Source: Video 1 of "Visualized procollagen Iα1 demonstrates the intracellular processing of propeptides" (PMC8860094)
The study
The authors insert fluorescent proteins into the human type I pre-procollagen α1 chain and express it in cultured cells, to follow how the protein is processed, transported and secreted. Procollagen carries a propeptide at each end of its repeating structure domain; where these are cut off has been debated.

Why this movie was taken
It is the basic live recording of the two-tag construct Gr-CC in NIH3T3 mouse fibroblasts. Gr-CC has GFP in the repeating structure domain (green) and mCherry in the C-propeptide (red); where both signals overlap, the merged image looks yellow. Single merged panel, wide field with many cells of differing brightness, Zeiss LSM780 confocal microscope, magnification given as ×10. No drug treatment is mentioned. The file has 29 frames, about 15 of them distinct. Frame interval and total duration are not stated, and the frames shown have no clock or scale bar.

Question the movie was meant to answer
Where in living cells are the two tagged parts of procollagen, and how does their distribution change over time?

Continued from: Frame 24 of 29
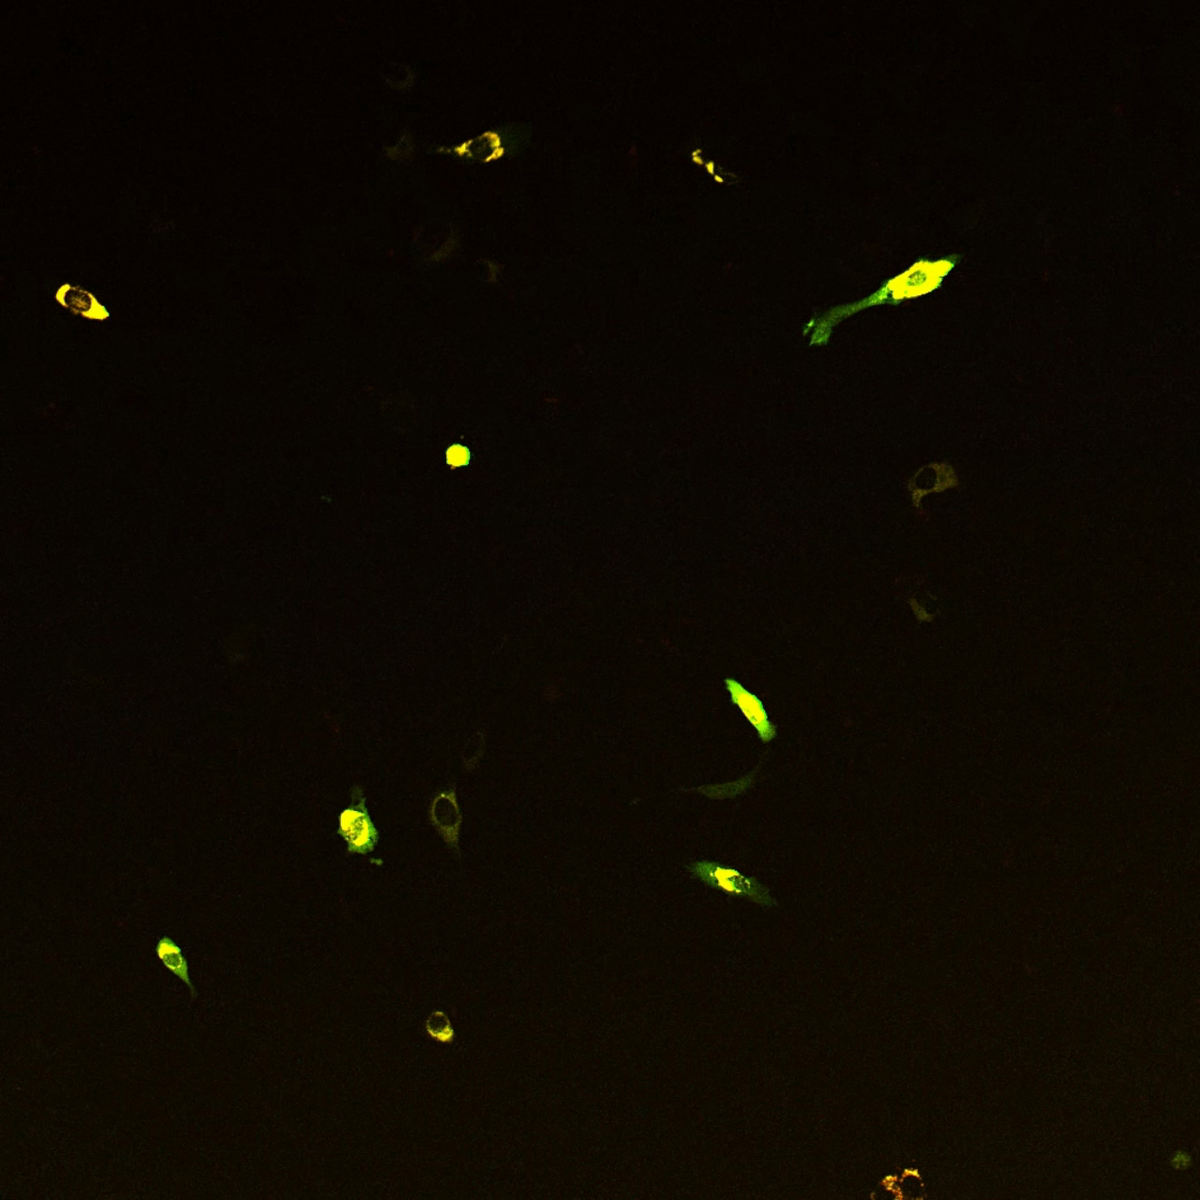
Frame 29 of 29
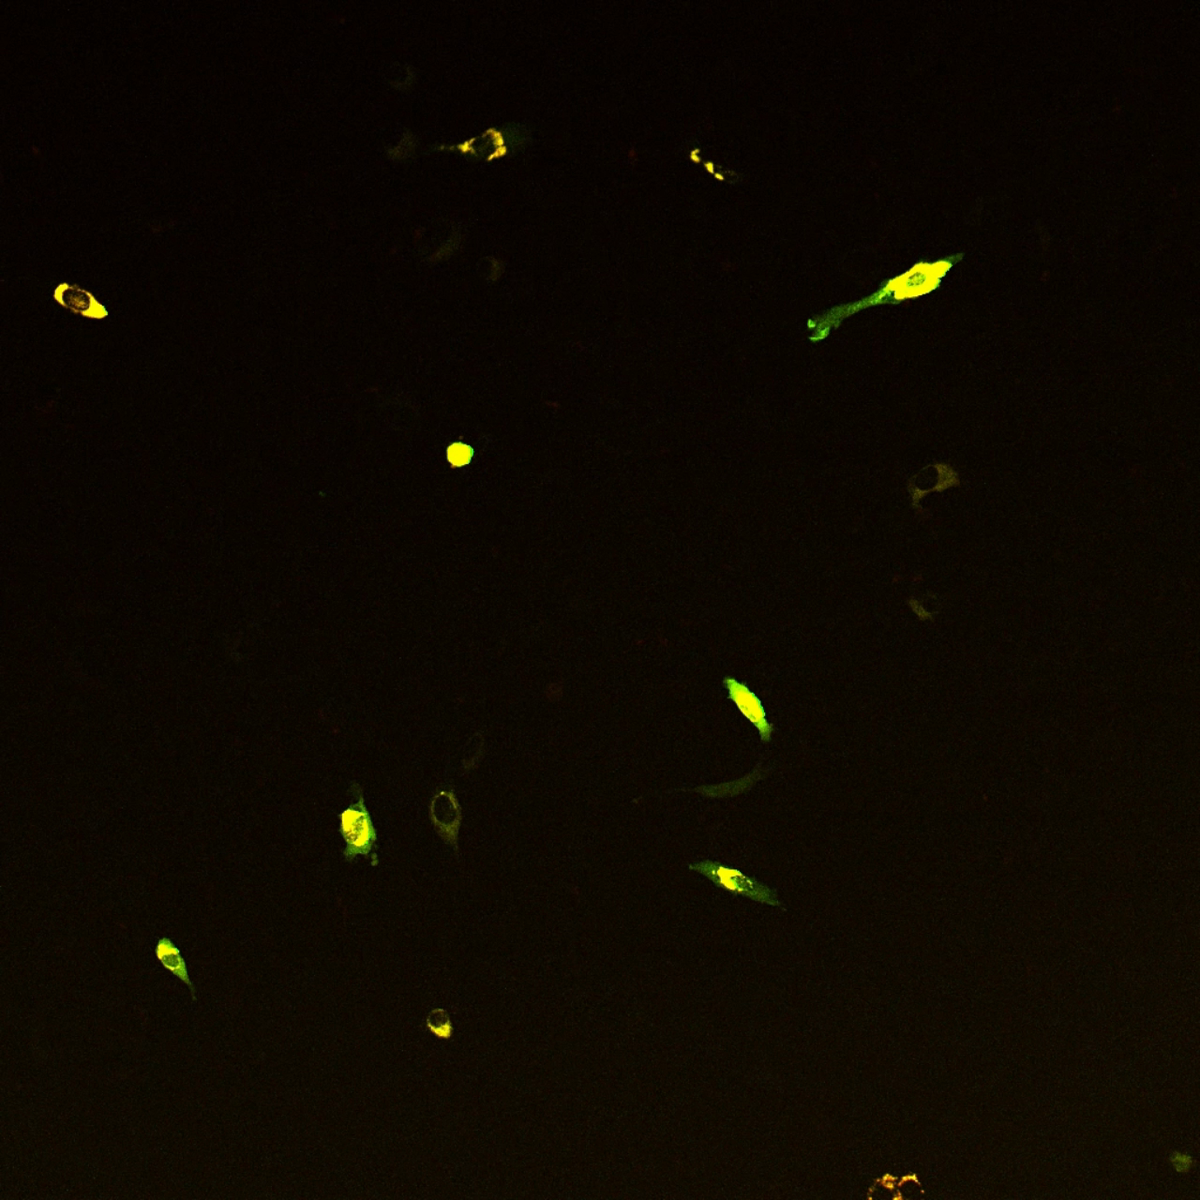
The fibroblasts end the movie still reshaping their edges, while most tagged procollagen stays around the nuclei. The cell with the perinuclear clump consolidates the extension it made on its formerly narrow side: the process lengthens slightly, fills with more GFP-rich signal and tapers to a point, leaving the cell spindle-shaped. The large elongated cell thickens its foot into a bright crescent beside a separate bright knob. GFP and mCherry brighten there in nearly the same proportion, so the foot is probably folding or thickening as it draws in, not newly separating the tags.

The formerly tailed cell's knob stands clear of the cell, then meets its margin again through a second small bead. This repeated contact favours a remnant still anchored or tethered over one lost from the cell. The slender cell's thread is faintly traceable again out to its spot, so its earlier fading was probably a detection limit and not loss of the fibre.

The round cell enlarges in outline by about a sixth in the last image, and brightens, while other cells show no such jump. It could be swelling, starting to flatten or moving in depth; one image cannot decide. The small cell's overlapping tags become still more one-sided as the rest of the rim dims, fitting ER or Golgi redistribution, though a local change in depth could contribute. The movie shows persistent perinuclear overlap and GFP-rich extensions, but resolves neither secretion nor where cleavage occurs.

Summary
Fibroblasts assemble pro-α chains into procollagen in the ER, pass it through the Golgi and secrete it. In Gr-CC, GFP marks the repeat domain and mCherry the C-propeptide, so intact chains should carry both. No clock is given, so times are frame numbers; the file holds about 12 different images, so fast steps are missed.

Both tags overlap around the nuclei from frame 1 to 29, consistent with an ER and Golgi pool. GFP outweighs mCherry in the processes of several strong expressers. The cells change shape much more than this pattern does. One long-tailed cell retracts its tail (frames 4–14), then loses most of the rest in one step (14–16), leaving a knob that touches its margin again at 21 and 29. New protrusions at its other end are also GFP-rich (9–14). A compact strong expressor steps toward its short tail and becomes spindle-shaped (1–14). A large elongated cell repeatedly remodels its foot, and another cell replaces a broad protrusion at one end with a lasting one at the other (14–29). These changes probably reflect actin assembly, contraction and adhesion turnover. A round cell does not divide, but enlarges in the last image.

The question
The movie answers this partly. It shows location clearly at the whole-cell scale: both tags overlap around nuclei, while GFP predominates in many processes (frames 1, 14 and 29). Change over time is mostly redistribution with cell shape (9, 14, 24), plus gathering of overlapping signal to one side of the nucleus in a small cell (14–29). No new tag separation, export or deposited matrix is resolved; when the large cell's foot brightens (19–29), both tags rise in nearly the same proportion. Failure to detect faint mCherry does not explain the GFP-rich regions, because equally dim perinuclear rims of some weak expressers hold both tags almost equally. They are therefore compatible with intracellular cleavage but do not prove it: free GFP from degraded chains could look similar and does not locate the cut. Without organelle markers, the ER and Golgi assignments remain inferred, and saturation hides changes in the brightest cells.

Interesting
1. GFP excess varies between cells. One bright cell with two perinuclear caps shows no clear GFP-rich extension, whereas a small elongated cell with a tapered tail has mCherry reading only about half its GFP both in the tail and over the nucleus. A small diffusible GFP fragment could do that, although light from above and below the nucleus contributes. I am confident of the contrast, not its cause. Unsaturated ratio imaging with a cleavage-site mutant and a tag-swapped construct, plus blots for free GFP, would help.

2. A small cell loses its pointed outline as its overlapping tags change from a rim to a one-sided cap (frames 14–29). Its outline shrinks by more than a quarter while its total signal falls only slightly, so existing material is being gathered. This could be cargo in the Golgi, or ER reorganisation as the cell rounds. I am fairly sure of the redistribution; a local change in depth could contribute. Z-stacks with ER and Golgi markers, and a synchronised release assay, would test it.

3. One cell at the field edge, probably with a touching neighbour, keeps mCherry-rich clumps throughout. These may be lysosomes: in other cells, autophagy delivers part of the procollagen there (PMC6331724), and acid quenches GFP but spares mCherry (PMC11864615). GFP is reduced, not absent, and the clumps ring the nucleus, so ER or Golgi is also possible. The imbalance is clear, but the identity is a guess. LysoTracker, bafilomycin to raise lysosomal pH, and autophagy mutants would test it.

